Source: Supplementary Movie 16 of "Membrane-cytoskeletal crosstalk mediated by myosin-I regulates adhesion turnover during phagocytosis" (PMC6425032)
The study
The authors use mouse macrophages to ask what two membrane- and actin-binding motors, myosin 1e and myosin 1f, do when cells engulf antibody-coated targets. In "frustrated phagocytosis", cells spread on flat IgG-coated glass that they cannot engulf. The paper calls the circular actin structures formed in this assay actin waves, made of actin-rich adhesion sites.

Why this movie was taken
It is paired with Movie 15 (wild type). The cells here should be bone marrow-derived macrophages lacking both myosins (double knockout), expressing EGFP-actin and stained with the membrane dye FM 4-64; the movie's own legend was not available. Panels: DIC (top left); plasma membrane, PM, by TIRF (top right, inverted: darker means more signal); actin by TIRF (bottom left, inverted); merge (bottom right, PM magenta, actin green). TIRF shows only what lies very close to the glass. The clock, read as minutes:seconds, runs from 00:00 to 02:50 over 35 frames, about 5 s apart. Scale bar length not stated for the movie.

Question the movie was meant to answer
In cells without these two myosins, how does the membrane signal near the glass compare with the actin signal over time?

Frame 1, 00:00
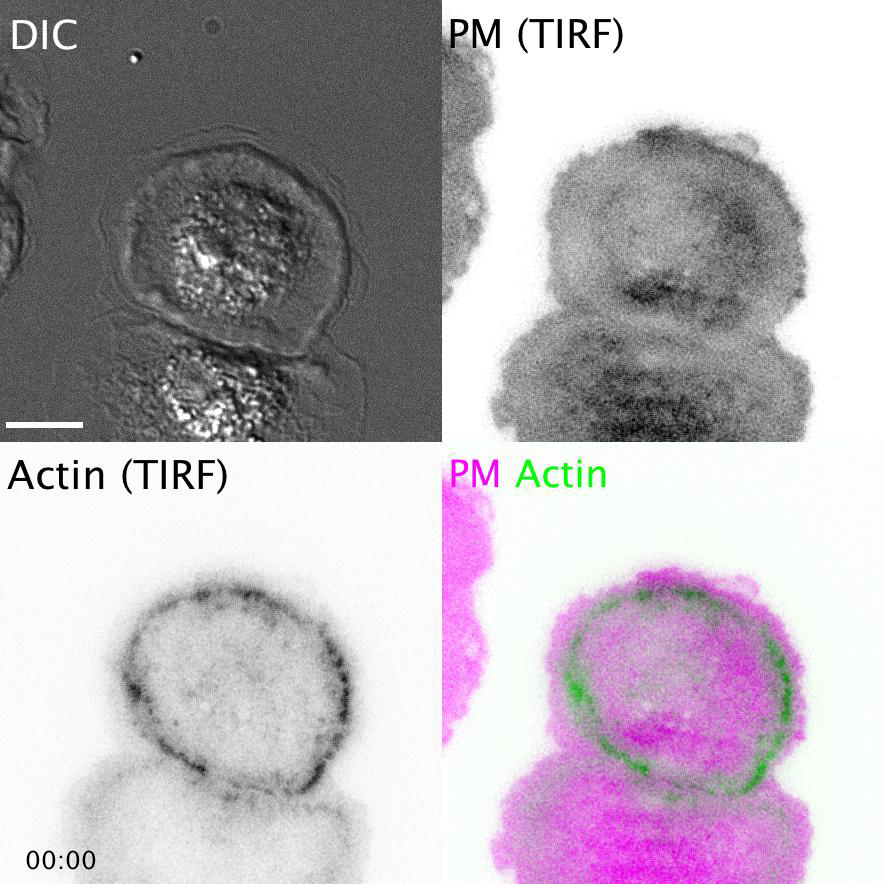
This macrophage is trying to swallow a surface it cannot enclose. Its Fcγ receptors bind IgG on the glass and, as known from other work, signal through Src-family and Syk kinases to drive Arp2/3-dependent actin assembly, so the contact spreads like a phagocytic cup opened flat. Myosin 1e and 1f normally bind membrane lipids through their tails and actin through their motor heads (PMC13142426), so they could hold membrane against the actin sites and affect its tension. This cell should lack both, and the test is whether membrane near the glass rises, drops or stays level where actin assembles.

The cell is already well spread, and its EGFP-actin is concentrated in a nearly closed ring of discrete puncta, the adhesion sites of the wave. The ring lies inside the cell margin, because FM 4-64-stained membrane extends beyond it as a thin skirt, and DIC shows a ridge near the same position. The membrane forms neither a matching band nor a clear gap there: along the flank with the densest puncta its signal on the ring is level with the skirt just outside. Its strongest patches lie inside the ring, under the cell body, and at part of the outer edge. Those inner patches may be folded or closely apposed membrane, or internalised dye, since TIRF signal reflects both amount and distance from the glass. The adjoining cell has much weaker actin signal, probably from lower EGFP-actin expression. One frame cannot show whether the ring is moving.

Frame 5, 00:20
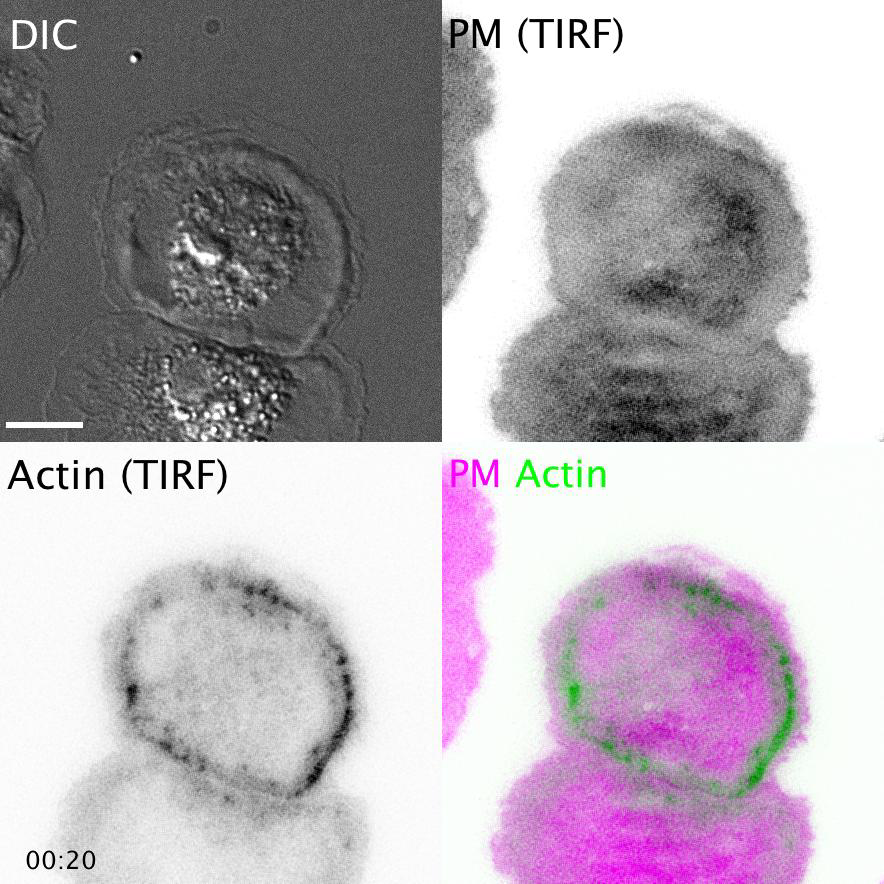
The macrophage is pushing new membrane past its adhesion ring while rebuilding the ring site by site. On the free side away from its neighbour, a thin membrane sheet advances beyond the old edge by 00:15. Pale gaps behind it suggest that it touches the glass only in places, like a ruffle settling down. A faint actin-containing lamella also widens on the adjacent flank, probably driven by Arp2/3-dependent assembly at the margin.

Just behind this lamella the ring breaks into sparse puncta, and beside that stretch extra puncta appear inside it. Behind the advancing sheet and the lamella the ring itself moves outward, by roughly 6 to 7% of its radius in 20 s, whereas the dense arc on the opposite flank hardly moves. Sites are probably turning over locally, with new ones forming farther out on the free side, so the wave advances on one side only.

FM 4-64 does not follow these changes. The inner patches persist, the one nearest the dense arc growing more distinct but staying inside it, and neither a membrane band nor a clear gap forms on the ring. The former edge patch now lies behind the advanced margin, weaker and more diffuse. A missing band alone does not show weak membrane–actin coupling.

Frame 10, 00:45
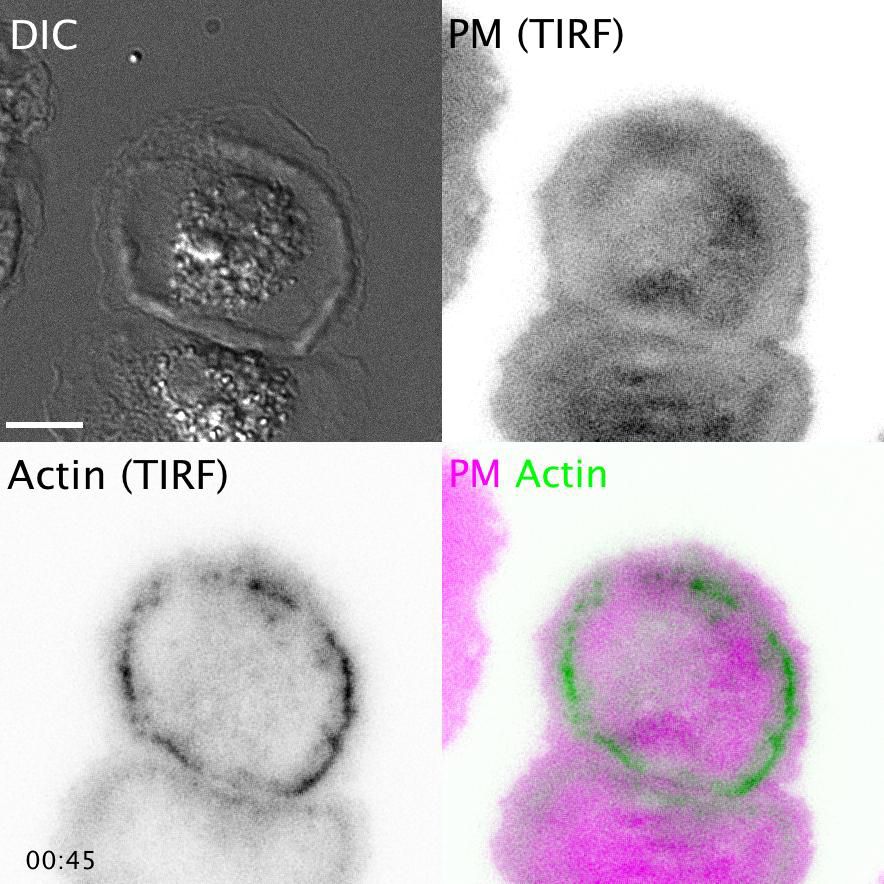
The macrophage is settling its new membrane onto the IgG while its adhesion sites reorganise behind it. On the free side, the pale gaps behind the advancing sheet fill in by about 00:30 to 00:35 and the FM 4-64 signal there evens out, supporting the earlier idea of a ruffle laying down, probably as Fcγ receptors engage more IgG.

On the flank where extra puncta had appeared inside the ring, the scattered sites give way to a narrower, more continuous arc by 00:40 to 00:45, so that disorder was temporary remodelling. Behind the newly settled sheet, actin gathers into a dense cluster, with a few sites just inside it at 00:45. The opposite arc stays put, so the wave still does not travel as a unit.

Membrane and actin remain mismatched: the inner patches persist, the dense arc crosses weaker FM 4-64 signal, and the patch near the free edge lies over sparse puncta beside the new cluster. Ring assembly evidently does not require local membrane enrichment here.

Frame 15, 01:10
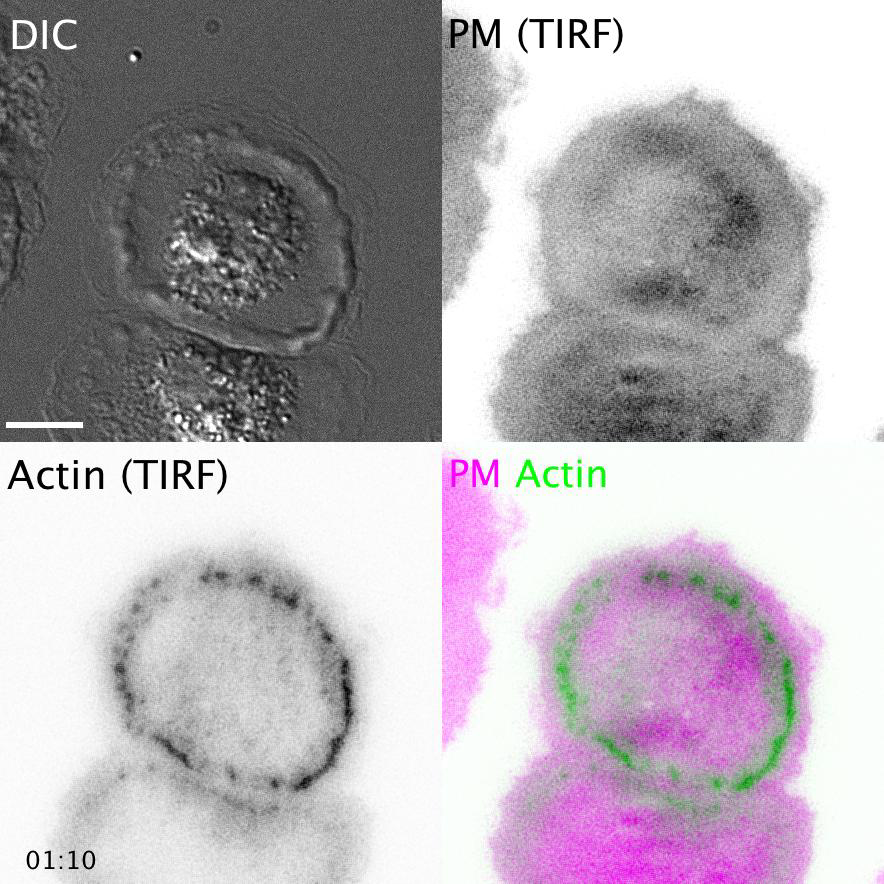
The macrophage is resolving its actin ring into separate adhesion sites without moving the ring outward. The dense cluster behind the settled sheet, and the few sites inside it, give way by 01:05 to 01:10 to a row of spaced puncta, and the flank opposite the dense arc changes from a near-continuous band to beads. The DIC ridge becomes scalloped near the dense arc, which itself stays nearly continuous. Local actin assembly and disassembly are probably focusing into discrete sites, with diffuse actin between them lost.

Spreading has slowed to small projections: a point on the free margin and, from about 01:00, a flap on the adjacent side. Little actin marks them, so they may be ruffles only partly touching the glass. Across the contact, the faint dots present in the neighbour from 00:00 now line up into a clearer, partly punctate arc, probably the neighbour's own adhesion sites.

FM 4-64 still does not copy the rearrangement. The inner patches flicker in shape but hold position, and the new puncta have no matching membrane spots, so actin can reorganise within 25 s while membrane distribution barely changes.

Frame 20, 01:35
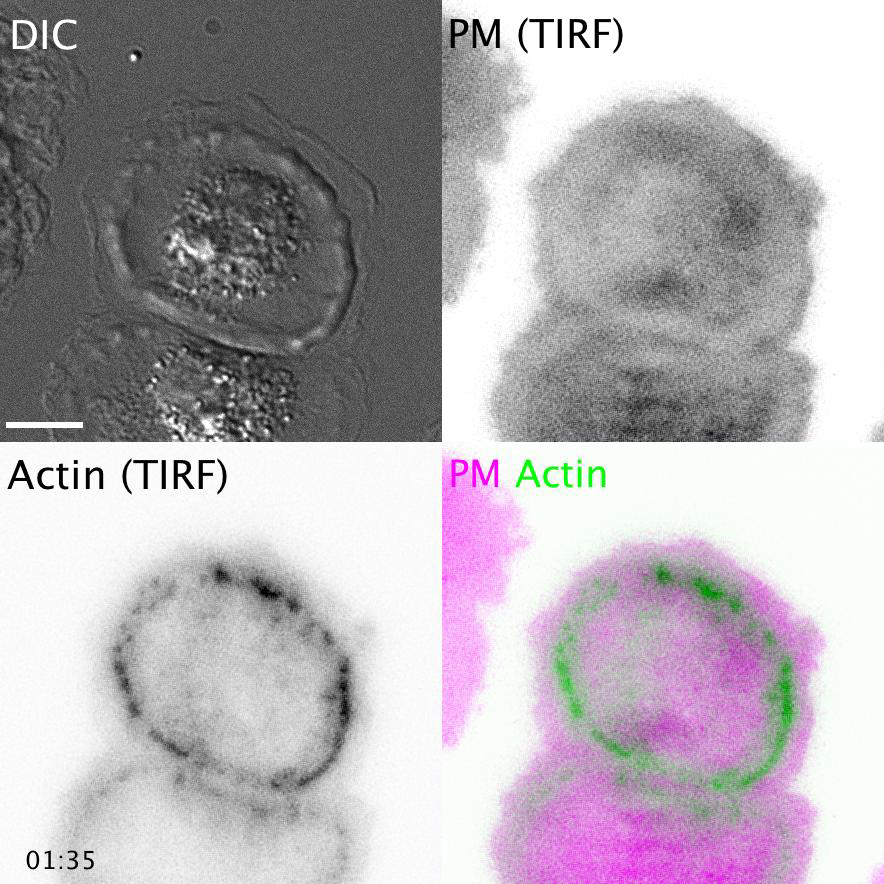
The macrophage is turning over its adhesion sites again behind the free margin. By 01:15 to 01:20 the row of spaced puncta loosens and a few sites lie just inside it. From 01:25 actin regathers into a dense cluster close to the old row. This repeats the earlier cycle of scattering and consolidation, and suggests that local Arp2/3-driven assembly and disassembly alternate within a ring that is no longer advancing. The once-continuous dense arc becomes more beaded, while the neighbour's actin arc resolves into clearer puncta, supporting its identity as adhesion sites.

At the margin, membrane fills in the notch between the two earlier projections. A sharp DIC edge there suggests a thickened or slightly raised ruffle, with little actin signal at the glass.

FM 4-64 again fails to track assembly: the diffuse patch overlapping the new cluster predates it and does not intensify as actin accumulates. The inner patch near the dense arc dims, but FM 4-64 falls in the neighbouring cells too, so dye bleaching or loss probably explains much of it; slight softening of focus by 01:35 may also contribute.

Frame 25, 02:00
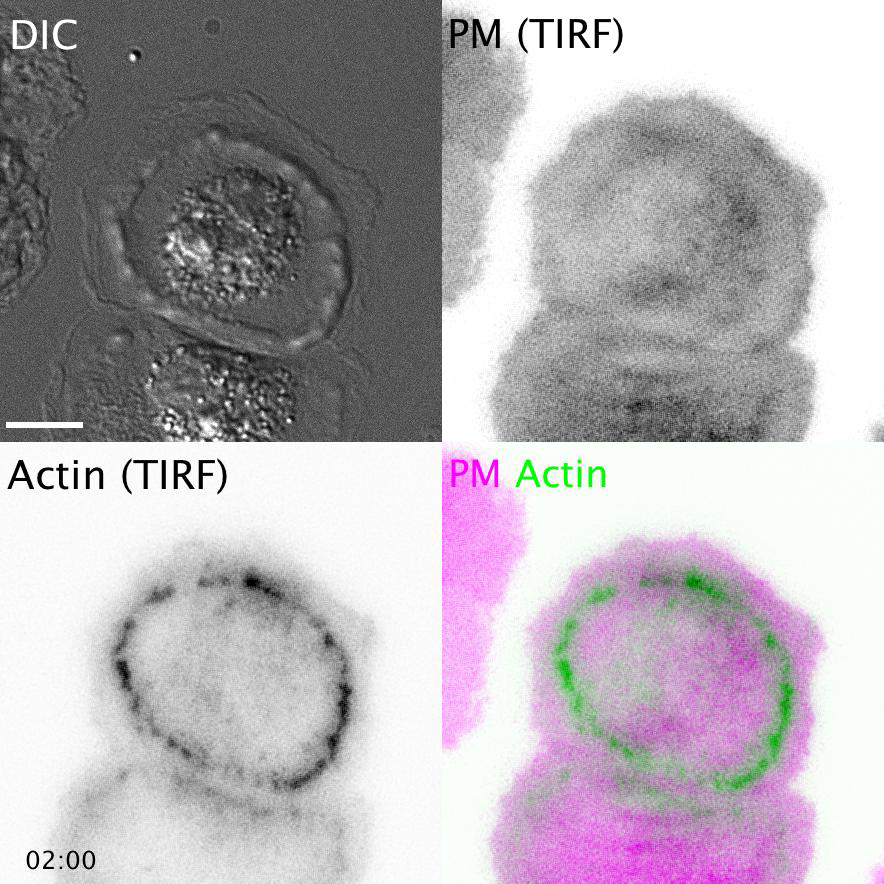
The macrophage goes through another round of scattering and consolidating its adhesion sites, this time over much of the ring rather than only behind the free margin. By 01:45 extra puncta lie just inside both the dense arc and the opposite flank, widening the ring. By 01:55 they are mostly gone and actin has narrowed into a beaded line, with new sites partly filling the sparse stretch beside the cluster. The cluster itself shrinks to one main focus, with diffuse actin and a few weak sites inside it. New sites probably nucleate on the inner side and are short-lived, while actin assembly recovers at the established ring. The ring does not travel in this interval.

The outer margin barely advances. The sharp DIC edge there softens, consistent with the ruffle flattening.

FM 4-64 forms no band as the ring sharpens. The inner patches dim, but so do the rest of the membrane and the neighbours, and the patches keep nearly the same contrast against the cell, about 1.6 times its mean. Their dimming is therefore mainly general dye loss or bleaching, with no good evidence that apposed membrane lifts or disperses here.

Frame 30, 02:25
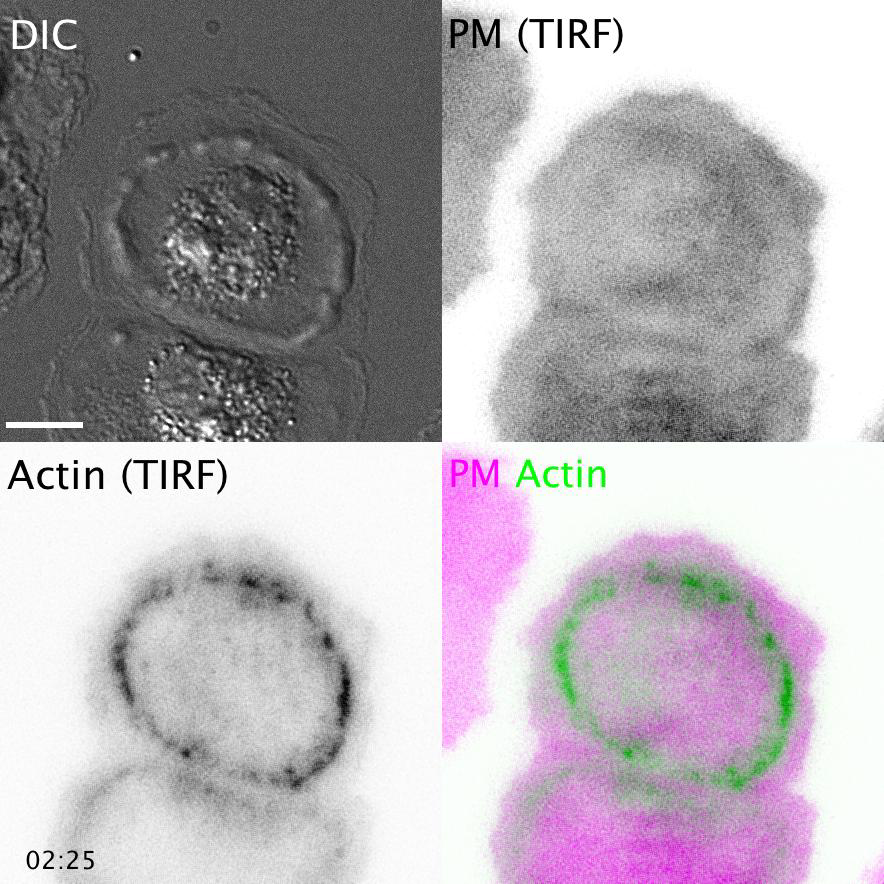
The macrophage is redistributing actin among its adhesion sites again, now unevenly around a ring that stays nearly in place. Behind the free margin, the single main focus splits by 02:15 to 02:25 into several weaker sites with diffuse actin just inside them, while a few puncta appear slightly outside the old line. A brief inner spur on the adjacent side at 02:10 is largely gone by 02:15, another sign that inner sites are short-lived. Along the neighbour, the beaded line thins to a few foci, so disassembly probably outpaces Arp2/3-driven assembly there. The dense arc persists, though its end near the neighbour loosens into scattered puncta.

The outer margin changes little beyond a small point on one flank.

FM 4-64 becomes more uniform. Along the dense arc it now dips slightly, to about a seventh below the skirt just outside, so strong actin still gathers no membrane. The inner patches lose contrast this time even though general dimming has nearly stopped, falling from about 1.6 to 1.4 or 1.5 times the cell mean, and a diffuse trace remains near the arc. Membrane may be dispersing or lifting there. The neighbour's membrane pattern softens too, so a focus change could contribute, although the actin puncta stay distinct.

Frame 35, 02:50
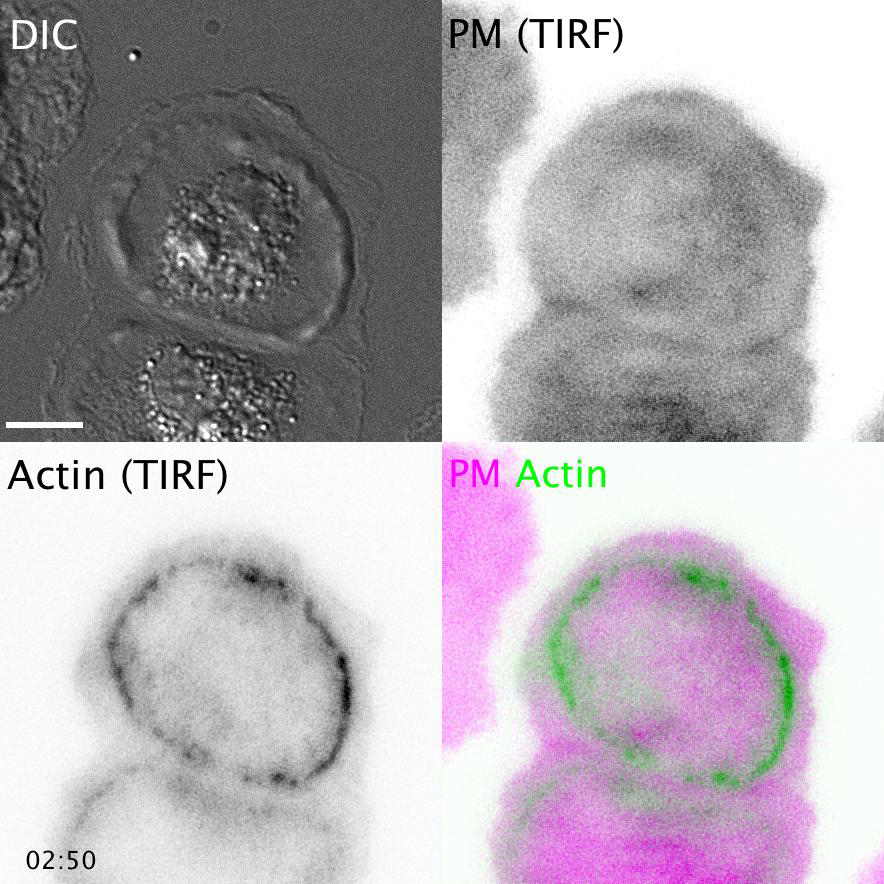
The macrophage pulls its scattered adhesion sites back into a narrower ring and, on the free side, pushes that ring outward again. Between the cluster and the dense arc, and around to the end near the neighbour, loose puncta merge by 02:40 to 02:50 into a thin, nearly continuous line. From the cluster round to the flank opposite the dense arc, a thin line forms farther out, so the ring there advances by roughly 7 to 9% of its radius in about 20 s while the dense arc stays put. The cluster regathers around one focus by 02:35 to 02:40, then spreads along the ring. The opposite flank stays weaker, with diffuse actin building inside it, and the ring remains sparse along the neighbour, so the balance of assembly and disassembly probably differs around the contact. The free margin smooths as small points retract or fill in, while faint actin widens the skirt on that weaker flank.

FM 4-64 still forms no band along the sharpened line, and only a shallow dip at the dense arc. A diffuse patch re-emerges beside the cluster, only partly overlapping it, and a small one persists inside the ring near the neighbour. In the paired wild-type movie, membrane signal drops by about a third along the travelling actin wave, so the difference here is a nearly absent gap rather than a missing membrane band. That suggests the myosins shape how membrane sits around the sites, but one cell of each kind cannot prove it.

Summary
The macrophage treats IgG-coated glass as a target too large to swallow. From other work, Fcγ receptors signal to Arp2/3, which builds actin-rich adhesion sites. Here those sites form a near-complete ring inside a thinner membrane skirt, already present at 00:00. The skirt advances on the free side by 00:15, settles onto the glass by about 00:35, and later grows mostly by small projections, with one flank widening again near the end. Behind it, the sites repeatedly scatter and regather: clustered at 00:45, spaced by 01:10, clustered again by 01:35, beaded over much of the ring at 02:00, split by 02:25, and narrower by 02:50. Local assembly and disassembly are probably alternating. The ring also moves outward on the free side and the flank next to it, in two steps: during about the first 30 s, and again from about 02:30 to 02:50. The area it encloses grows by about a fifth, while the dense arc barely moves. FM 4-64-stained membrane follows none of these cycles. Its overall signal falls by about 20% from its early peak in this cell and its neighbours alike, so most dimming is probably bleaching or dye loss.

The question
In this cell, membrane near the glass neither gathers nor clearly thins where actin does. FM 4-64 never forms a band matching the ring. At the dense arc it is level with the skirt just outside at 00:00, and only about a seventh lower at 02:25; the strongest patches lie inside the ring. The patch near the free-side cluster overlaps actin only partly and does not strengthen as actin accumulates by 01:35. The paired wild-type movie (Movie 15) differs: a wide band of separate actin sites travels outward, and membrane signal along it is about a third lower than at the leading margin and lower still relative to the membrane behind. The wild-type feature is thus a membrane gap at the wave, and this double-knockout cell largely lacks it. That fits a role for myosin 1e/1f in how membrane is held around adhesion sites, but the movies show one cell each, with differently built waves, and TIRF cannot separate less membrane from membrane farther from the glass.

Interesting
First, the ring expands unevenly: its free side advances in two steps between 00:00 and 02:50 while the dense arc stays pinned and its end near the neighbour draws slightly inward. Stronger adhesion or local tension could hold that arc. I am fairly sure of the movement, not the cause. Traction force microscopy with a vinculin marker would test it.

Second, adhesion sites scatter and regather, often with short-lived sites on the inner side (01:45, 02:10). This could be repeated nucleation behind an established ring. I am fairly sure of the turnover, less sure that it is periodic. Faster imaging with site tracking, with and without the Arp2/3 inhibitor CK-666, would test it.

Third, the membrane patches inside the ring keep most of their contrast until about 02:00 and then lose some of it, when the general dimming has nearly stopped. Folded membrane may be unfolding into the spreading skirt, or lifting from the glass. Confidence is low, because a focus change could contribute. Focus-locked multi-angle TIRF would separate distance from amount, and membrane-tension measurements would test unfolding.

